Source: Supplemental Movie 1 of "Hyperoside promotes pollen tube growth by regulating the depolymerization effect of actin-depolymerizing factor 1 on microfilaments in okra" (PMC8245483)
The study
The authors ask how hyperoside, a flavonoid that accumulates in okra flowers, affects pollen germination, pollen tube growth and the actin cytoskeleton. They use Nicotiana benthamiana leaf cells as a convenient system for watching microfilaments in living plant cells.

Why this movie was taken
It is the no-treatment condition in a set of three; the other two are leaves given buffer only and leaves given buffer with 0.1 mM hyperoside. Here the leaf received no solution. Leaf cells transiently express Lifeact fused to GFP (green), which labels filamentous actin. Single panel, laser confocal microscopy, 57 frames covering about 10 min according to the caption; the exact frame interval is not stated (roughly 10 to 11 s if evenly spaced). No clock or scale bar is visible in the frames supplied.

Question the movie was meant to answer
What do the actin microfilaments in untreated leaf cells look like over about 10 min of imaging, and does their organisation or brightness change?

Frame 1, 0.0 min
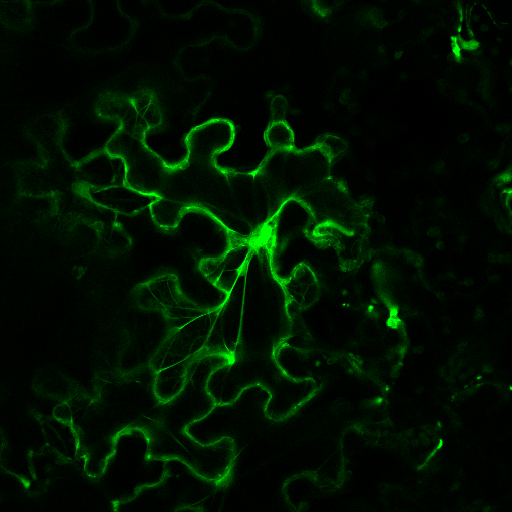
The leaf epidermis is a jigsaw of lobed pavement cells, each mostly filled by a vacuole that presses the cytoplasm into a thin layer against the wall. Lifeact-GFP binds filamentous actin, so it shows the tracks in this cytoplasm. In plant cells generally, myosin XI motors walk along actin bundles, driving cytoplasmic streaming and moving organelles, while finer cortical filaments grow, sever and rebundle within seconds to minutes. This leaf received no solution, so it shows how much the network changes on its own under repeated imaging, the baseline against which the buffer and hyperoside leaves can be judged.

At the start, the central cell looks alive and well organised. Its actin outlines the lobes, and thick bundles converge on a bright cytoplasmic mass that probably surrounds the nucleus; unbound Lifeact-GFP may add to the signal there. From this mass, straight strands cross the dark vacuole to the cell edge, as expected of transvacuolar strands held open by actin cables. In several lobes the optical section grazes the cortex and reveals a fine filament mesh. Neighbouring cells range from bright to nearly dark, probably because transient expression is patchy and some lie out of focus, so a dim cell need not have less actin.

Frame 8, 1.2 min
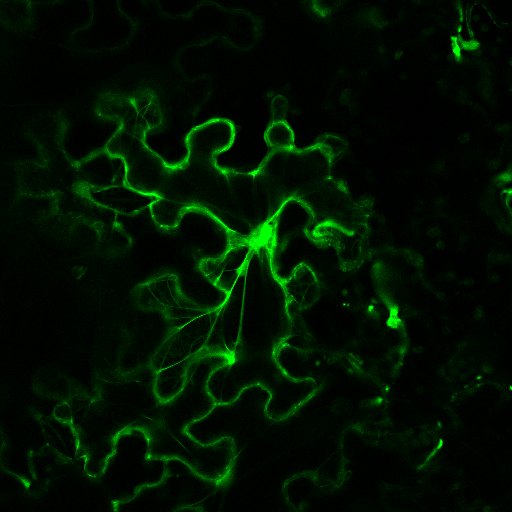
The central cell holds its whole actin framework still over this first minute or so. The same thick bundles run from the presumed perinuclear mass across the vacuole to the same edge sites, and overall Lifeact-GFP signal stays within about 2% of its start. The bundles are probably crosslinked and anchored at both ends, which would let them persist even while their subunits exchange.

The finer structures are just as steady. Small dark gaps in and beside the perinuclear mass keep their places and shapes; they are probably bodies or pockets of vacuole that exclude the probe and are lodged among the bundles. The thin filaments in the small lobe beside the mass also stay where they were. Single cortical filaments in Arabidopsis hypocotyl cells last only 15 to 20 s (PMC13280191), so strands that survive a minute are more likely small bundles. Overexpressed Lifeact can itself stabilise microfilaments (PMC5368923), so part of this stillness may come from the probe.

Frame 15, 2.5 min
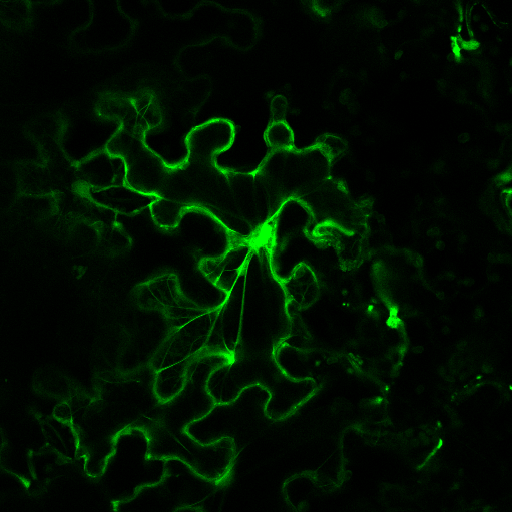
The central cell keeps its actin in place for a second minute. The long bundles still link the presumed perinuclear mass to the same edge sites with no visible break or new cable, and signal along the bundles as a whole is nearly unchanged.

The gaps beside the mass and the crossings of the filaments in the small lobe also hold their positions, so neither organelle traffic nor filament sliding can be seen here. Organelles in N. benthamiana leaf epidermis commonly move at 0.6 to 3 µm per second, although many are nearly immotile at any time (PMC4591342). The bodies that make these gaps are therefore probably parked, held between bundles, while faster unlabelled cargo could pass unseen.

The first slow change is local. The single straight strand that crosses the vacuole from the mass has begun to dim, and so has the fine mesh in the large lobe it passes, by a few per cent more than the thick bundles. Strand cytoplasm thinning, or the strand easing out of the optical section, could each do this.

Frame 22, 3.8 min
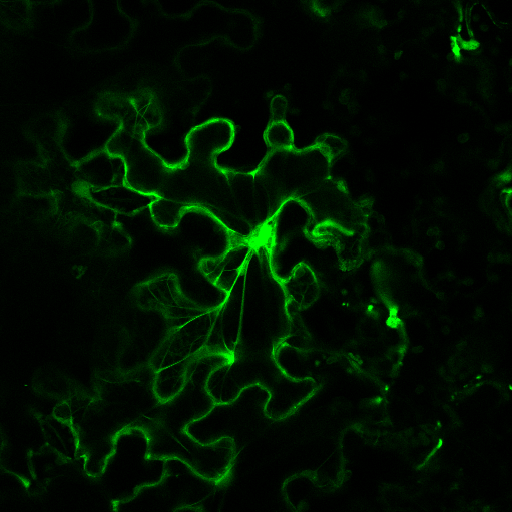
One actin strand of the central cell now fades clearly while the rest of the framework holds. The straight strand crossing the vacuole loses about a sixth of its peak Lifeact-GFP signal in this interval and looks slightly broader, but keeps its course and both attachments. Broadening with dimming is what a strand shifting slightly above or below the optical section would give; loss of filaments from the strand would dim it too, and one section cannot separate them. Simple bleaching is a poor explanation, because the bright bundles as a group lose only about 1% in the same time.

The thick bundles still run from the presumed perinuclear mass to the same edge sites without fragmentation or collapse into thicker cables. The dark gaps beside the mass and the filaments of the small lobe have not moved, which fits bodies and small bundles held in place rather than continual traffic between them.

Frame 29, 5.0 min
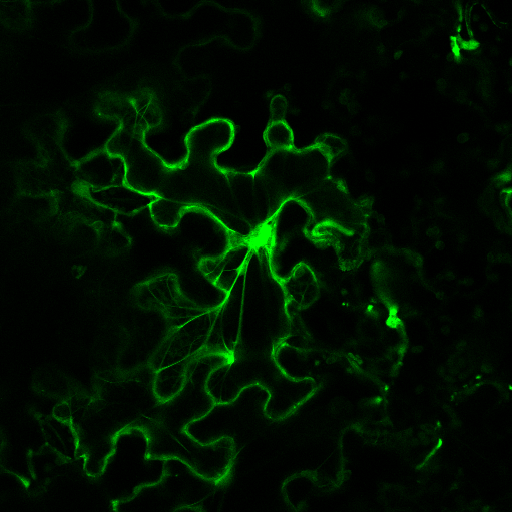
At about the midpoint the central cell keeps every thick bundle and edge attachment it began with. No cable has visibly broken, appeared or been rerouted in five minutes, so remodelling of the main tracks must be slow or balanced by replacement at the scale resolved here. The stable pattern cannot reveal how quickly subunits exchange within a bundle.

The slow local fading continues. The straight strand across the vacuole is down by nearly a third in peak signal from the first minute, and the fine mesh in the large lobe by about a tenth, while the bright bundles have lost only about 2%. The triangular pad of cytoplasm where this strand joins a thick bundle has also begun to shrink, by about a tenth of its area. Cytoplasm draining along the strands would shrink such a pad, and so would the section sliding off it.

The gaps around the perinuclear mass and the filaments in the small lobe remain fixed, with the small-lobe signal if anything slightly higher. Opposite trends in two lobes favour a slow shift of the focal plane or tissue over general actin loss.

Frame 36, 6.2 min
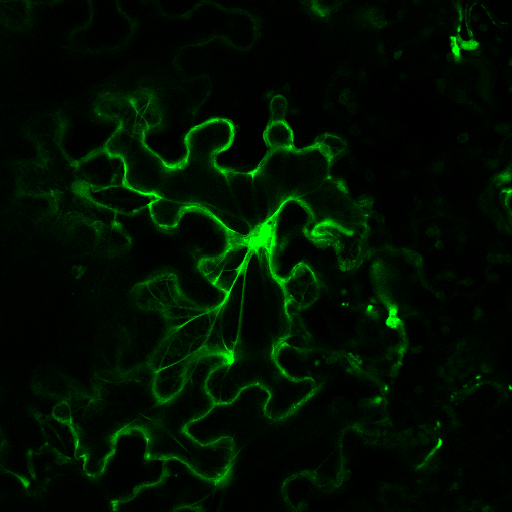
The central cell is almost unchanged in this interval. The long bundles join the presumed perinuclear mass to the same edge sites with no visible break or rerouting, and the straight strand that had been fading holds nearly constant. A pause of this kind argues against steady bleaching as the main cause of that fading and fits a change in focus or in strand position that has slowed for now.

The cytoplasm around the presumed nucleus also keeps its pattern. The small dark gaps stay in the same places with the same outlines. In leaf epidermal cells generally, plastids and other organelles often gather around the nucleus and are anchored by actin; bodies held this way, or fixed pockets of vacuole, would explain gaps that do not move. In the small lobe, the fine filaments keep their crossings.

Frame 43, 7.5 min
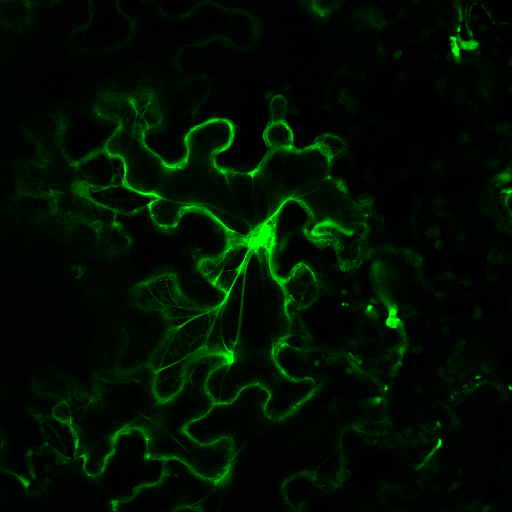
The central cell shows no reorganisation of its actin over this interval. The long bundles keep their routes from the presumed perinuclear mass to the cell edge, and the gaps beside the mass and the small-lobe filaments keep their places. Brightness, though, now slips more widely. Bright bundles and dim neighbouring outlines both lose about 2% within this interval, and the mesh in the large lobe about 4%. A loss shared by separate cells points to bleaching or a focus change acting on all of them, not to actin disassembly in one cell.

The pad of cytoplasm at the base of the straight strand keeps shrinking relative to this general dimming, so something local is added to it, either thinning of the cytoplasm or a shift out of the section.

The core of the mass looks close to saturated, so a modest change in actin or free probe there could go unseen. The separate bundles and lobe mesh are better places to judge brightness against the treated leaves.

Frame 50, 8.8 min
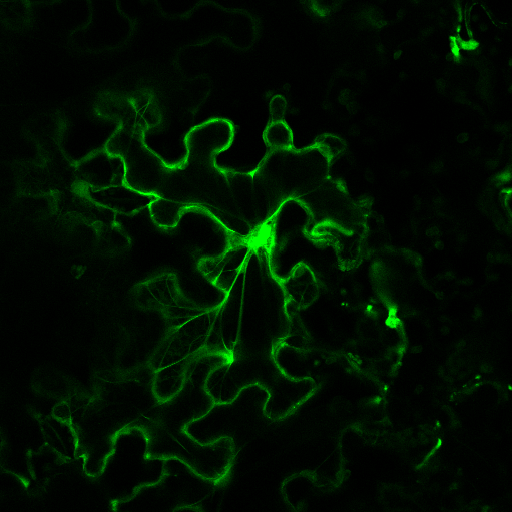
The central cell's actin layout is the same nearly nine minutes into imaging, but its signal is now measurably lower. The long bundles run from the presumed perinuclear mass to the same edge sites with no break or rerouting. Lifeact-GFP along the bright structures is about 6% below the first minute, the mesh in the large lobe about 18%, and the straight strand's peak about 40%. The strand has resumed fading after its pause, while still keeping its path across the vacuole.

The dark gaps beside the mass and the fine filaments in the small lobe are still where they began, so their stability is as marked as that of the cables. No flow of cytoplasm is visible around them, although streaming of unlabelled cargo was not tracked.

For the treated leaves, this sets a useful threshold. Slow dimming, even strong dimming of one strand, occurs with no treatment at all, whereas breakage, rerouting or gain of bundles would stand out.

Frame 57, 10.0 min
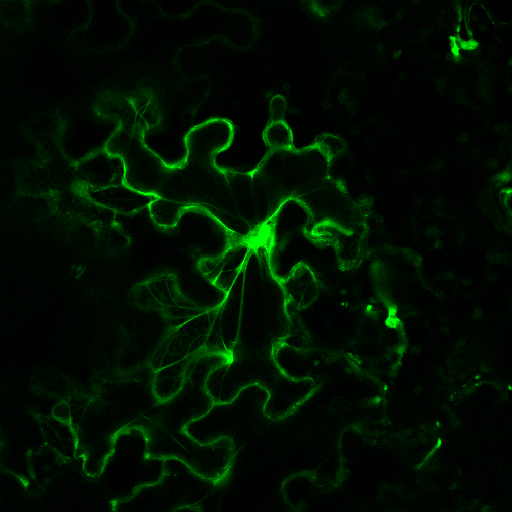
The central cell finishes ten minutes of imaging with the arrangement of actin it started with, but not the same brightness. The same long bundles join the presumed perinuclear mass to the same edge sites, and the lobe meshes keep their filaments. With no visible break or rerouting, loss and replacement of filaments within these cables are probably balanced, helped by crosslinking and perhaps by Lifeact itself.

Lifeact-GFP on the bright structures ends about 7 to 10% below the first minute, and the straight strand at little more than half its early peak. The triangular pad at its base is smaller by about a fifth after allowing for the general dimming. Bleaching can explain the shared part. The strand's extra loss comes with broadening, so a slow focus or tissue shift is the simplest cause, though thinning of the strand is possible.

The dark gaps and the small-lobe filaments have not visibly moved, so the movie gives no direct evidence of streaming. This is essentially one cell, and only the buffer leaf can control for adding liquid.

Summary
Leaf pavement cells hold their cytoplasm in a thin layer around a large vacuole. Actin bundles carry strands of it across the vacuole, while finer filaments form a mesh at the cortex. In other plant cells, myosin XI uses such bundles as tracks for streaming, and single cortical filaments can last only 15 to 20 s (PMC13280191).

From 0.0 to 10.0 min, the central cell kept the same Lifeact-GFP-labelled bundles between its presumed perinuclear mass and the cell edge. No thick bundle visibly broke, appeared or was rerouted. Crosslinking, anchorage and balanced subunit exchange probably maintain them, perhaps helped by Lifeact.

Smaller structures were just as still. The dark gaps beside the mass and the crossings of filaments in the adjacent small lobe kept their positions, with frame-to-frame flicker no greater than image noise. The real changes were slow. Signal fell gradually, one straight strand across the vacuole dimmed strongly, mostly between 2.5 and 5.0 min, and the triangular pad of cytoplasm at its base shrank by about a fifth.

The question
The movie answers the organisation part clearly for one cell. The thick bundles, lobe outlines and cortical mesh persist, with no resolvable rearrangement.

Brightness does change. Bright structures lose about 7 to 10% between the first minute and 10.0 min, with similar losses in neighbouring cells, so bleaching or a shared focus change is likely. The mesh in one large lobe loses about 19% and the straight strand about 45% of its peak, whereas the small lobe ends slightly brighter. Such opposite local trends fit a slow shift of the tissue through the focal plane better than general actin loss. The perinuclear core is saturated and could hide a change. The buffer leaf dims by a similar amount, about 12%, so dimming of this size should not be credited to a treatment. More cells and a z-stack are needed.

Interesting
1. Several bundles meet at one bright focus on an inward bend of the cell edge, present from 0.0 to 10.0 min. It may be a stable anchor at the plasma membrane, or simply cytoplasm pooled at a bend. I am confident it persists, but not of its role. Labelling plasma membrane and cytosol, then cutting a bundle by laser, would show whether it bears tension.

2. One narrow lobe contains a closed actin-lined ring with a fainter loop beyond it, both keeping their shape. The ring dims by about 15% while the loop's far rim brightens slightly, which favours one curved lobe cut twice by a slowly shifting section over actin lining a constricted neck. A z-stack with a wall stain would decide.

3. Nothing in this cell visibly streams, although organelles in N. benthamiana leaf epidermis usually move at 0.6 to 3 µm per second (PMC4591342). The cell may be quiescent or stabilised by Lifeact, or the moving cargo may simply be unlabelled; the frame interval is also unstated. Confidence in the stillness of the labelled structures is high, but not in its cause. A mitochondrial or Golgi marker with faster imaging would test this.

